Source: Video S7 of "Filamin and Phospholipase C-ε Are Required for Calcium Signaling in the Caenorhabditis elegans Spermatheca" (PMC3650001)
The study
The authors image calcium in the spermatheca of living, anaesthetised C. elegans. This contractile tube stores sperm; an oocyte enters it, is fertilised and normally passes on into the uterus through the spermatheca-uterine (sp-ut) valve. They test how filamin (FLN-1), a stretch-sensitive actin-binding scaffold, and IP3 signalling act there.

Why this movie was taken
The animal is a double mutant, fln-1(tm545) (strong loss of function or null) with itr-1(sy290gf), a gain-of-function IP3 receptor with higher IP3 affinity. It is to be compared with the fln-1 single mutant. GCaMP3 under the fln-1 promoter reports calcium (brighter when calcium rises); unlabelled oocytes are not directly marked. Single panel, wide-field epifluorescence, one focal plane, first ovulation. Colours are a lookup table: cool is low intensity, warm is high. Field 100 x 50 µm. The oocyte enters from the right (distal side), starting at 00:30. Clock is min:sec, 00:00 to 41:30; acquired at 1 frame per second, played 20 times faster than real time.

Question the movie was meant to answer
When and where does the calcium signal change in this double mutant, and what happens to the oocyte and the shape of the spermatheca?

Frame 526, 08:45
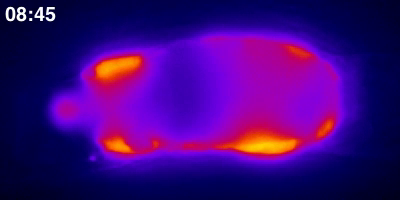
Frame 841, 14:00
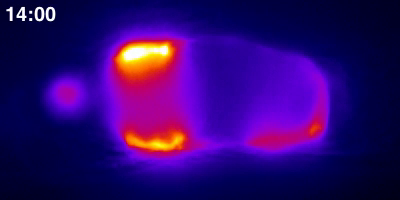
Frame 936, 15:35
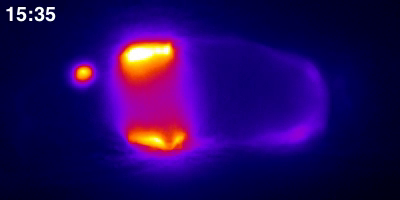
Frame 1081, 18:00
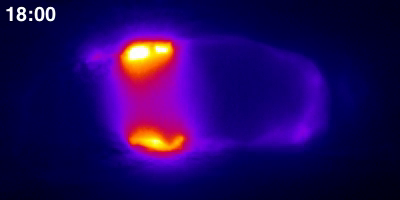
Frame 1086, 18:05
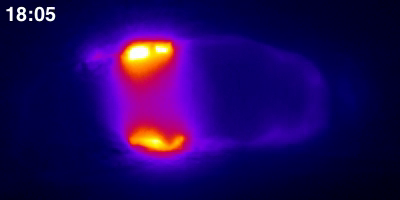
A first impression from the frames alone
The spermatheca alternates between pulse trains and proximal plateaus, like a slow bursting oscillator. Frames and notes: train 1 (04:50-13:40) gives way abruptly to proximal plateau 1 (from 14:00). As that plateau wanes (20:30-23:40), the neck refires (22:40) and train 2 follows (23:55-28:55). Proximal cells recover during train 2, and the train stops when they are bright again; plateau 2 then lasts to 41:30. The pulses slow before each train fails. Inference: a slow variable (ER store filling, ITR-1 inactivation, IP3 supply, or wall tension set by proximal tone) may switch the tissue between two states, with proximal calcium somehow suppressing the distal pacemaker. Train 1 ran with proximal cells active too, so the exclusion is not complete, and two cycles in one animal could be coincidence.

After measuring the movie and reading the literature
Calcium pulses stop and restart around a trapped embryo
In two worms, each lacking filamin and with boosted IP3 signalling, the sperm-storing tube fired calcium pulses, fell silent for minutes except for a steady glow at the embryo's exit side, and fired one second train; the paper plots this, and nothing here shows a regular slow oscillator or that the exit-side cells switch the pulses off.

The cause of what follows could not be tested: no tension, IP3, store or proximal-silencing data exist here, and there is one movie per genotype.

What is seen is clear. In this filamin-null, IP3-receptor gain-of-function worm, regional traces show a first pulse train from about 04:50 to 13:40, a lone wave at 14:45, distal silence while exit-side cells stay bright, a second train from 23:50 to 28:55, then distal silence until 41:30. It is not a display, motion or bleaching effect.

The same course appears in 1 of 5 other movies, the one other strain with raised IP3 signalling and no filamin (fln-1; lfe-2): pulses end at 14:00, a lone wave follows at 15:10, a second train runs from 18:36 to about 22-23:30. One fln-1 animal pulses nearly throughout, and one wild type gives a single train in a shorter record. The last two intervals lengthen in five of five mutant trains (main 2, fln-1; lfe-2 2, fln-1 1) and not in one wild-type train, but the effect is weak in the first fln-1; lfe-2 train and brief in the second train here.

The proposed mechanism is not supported. Slow proximal and distal levels correlate at 0.04 here and +0.49 in fln-1; lfe-2, and here proximal cells are brightest during the first train. Here proximal calcium does sag before the restart, which favours the idea, but most of its fall follows the first new wave. In fln-1; lfe-2 it is flat beforehand, the restart begins in proximal-central cells, and the second train fails with proximal calcium lower than before. No third train came in either movie, and the second silence outlasted the first gap. Two bouts do not make an oscillator, though a slow variable that runs down is not excluded.

The glow needs care. Wild type also shows a bright contracted region after exit, but its whole-field signal returns towards pre-entry level (1.21), whereas here it is 1.8-2.8 and in fln-1; lfe-2 2.0-2.6. The mutant glow is thus probably sustained calcium, with compaction adding to it.

I infer a pinched embryo keeping a partly filled bag near pulse threshold. What restarts it is unknown. A faint distal-neck glow switches off 1.5-4.5 min earlier in both animals, which could be neck relaxation for a next ovulation, but no oocyte is visible.

Figure 6 of the source paper plots both courses without comment in the passages read; Figure 5B' shows a milder proximal band with fading distal pulses. PKA activation is known to give pulses in empty spermathecae. The observation is sound and in print as a plot.

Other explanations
(1) Autonomous slow burst oscillator (store, ITR-1 inactivation or IP3): about 15%. For: a second train in 2 of 2 raised-IP3 movies; lengthening last intervals in 4 of 4 of their trains. Against: third train in 0 of 2. First gap about 7.5-9 min in main, later silence at least 12 min; first gap about 3.5-4.5 min in S8, later silence at least 5.5-7 min with only small neck blips. A damped or one-off slow variable is not excluded. (2) Proximal calcium suppresses the distal pacemaker: about 5%. For: in 1 of 2 movies proximal sags before train 2 (-8 units/min over 2 min). Against: slow proximal-distal correlation 0.04 in main and +0.49 in S8; S8 proximal flat before restart (+0.07 units/min over 1 min, -0.6 over 2-3 min); S8 restart begins proximal-central (18:36); S8 train 2 fails at lower proximal level (30) than in its first plateau (44). Correlation cannot exclude a hidden influence; silencing proximal cells is the needed test and was not possible. (3) Next ovulation attempt onto a blocked bag triggers train 2: about 20%. For: neck glow shuts off 1.5-4.5 min before restart in 2 of 2; oocyte entry is the known trigger. Against: no oocyte seen entering in either; no wall displacement (weak test); neck fires late in S8. Needs DIC. (4) Optical or density artefact for the silence and restart: under 3%; proximal falls 63 to 25 in 30 s with nearly fixed outline, and GFP and GCaMP/tdTomato controls show little shape effect on totals. Compaction may still add to the glow.

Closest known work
Nearest: PMC3650001 (source, opened): same animals, traces and kymograms in Figure 6; only the description, measurements and lack of a third train are left as new. PMC7444582 (Galpha-s/PKA in the spermatheca, opened by keyword passages): same tissue; pulses recur in empty spermathecae when GSA-1 or PKA is activated and need PLC-1, and kin-1 RNAi gives proximal-only calcium; differs in genotype, and no train-silence-train around a pinched embryo was found in passages read. PMC7340503 (PIEZO, opened by keyword passages): calcium near normal in pezo-1; not the pattern. PMC12645292 and PMC3261773: title and abstract opening only; related regulation, and general bursting theory.

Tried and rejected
Proximal gating: slow-level correlation, proximal level during pulsing versus silence (medians 57 and 61 in main; 34 and 31 in S8), slope before restart and regional onset order; not supported. My pulsing flag also caught the lone wave and slow edges, so its transition times were dropped. Periodicity: no third train in 0 of 2. 'The glow is the ordinary after-exit state', in my first draft: cut back after whole-field signal was compared with pre-entry level. 'Slowing in five of five trains': kept only for last two intervals; ratio fails in some settings for S8 train 1, and main train 2 shows it only in its last two intervals. First-pass interval lists had missed pulses in S8 train 1. Motion test for a second ovulation: none seen, weak in anaesthetised tissue. Bleaching: rejected, signal recovers in train 2. Searches found nothing closer. S2, S5, S9 not opened (five-movie limit).

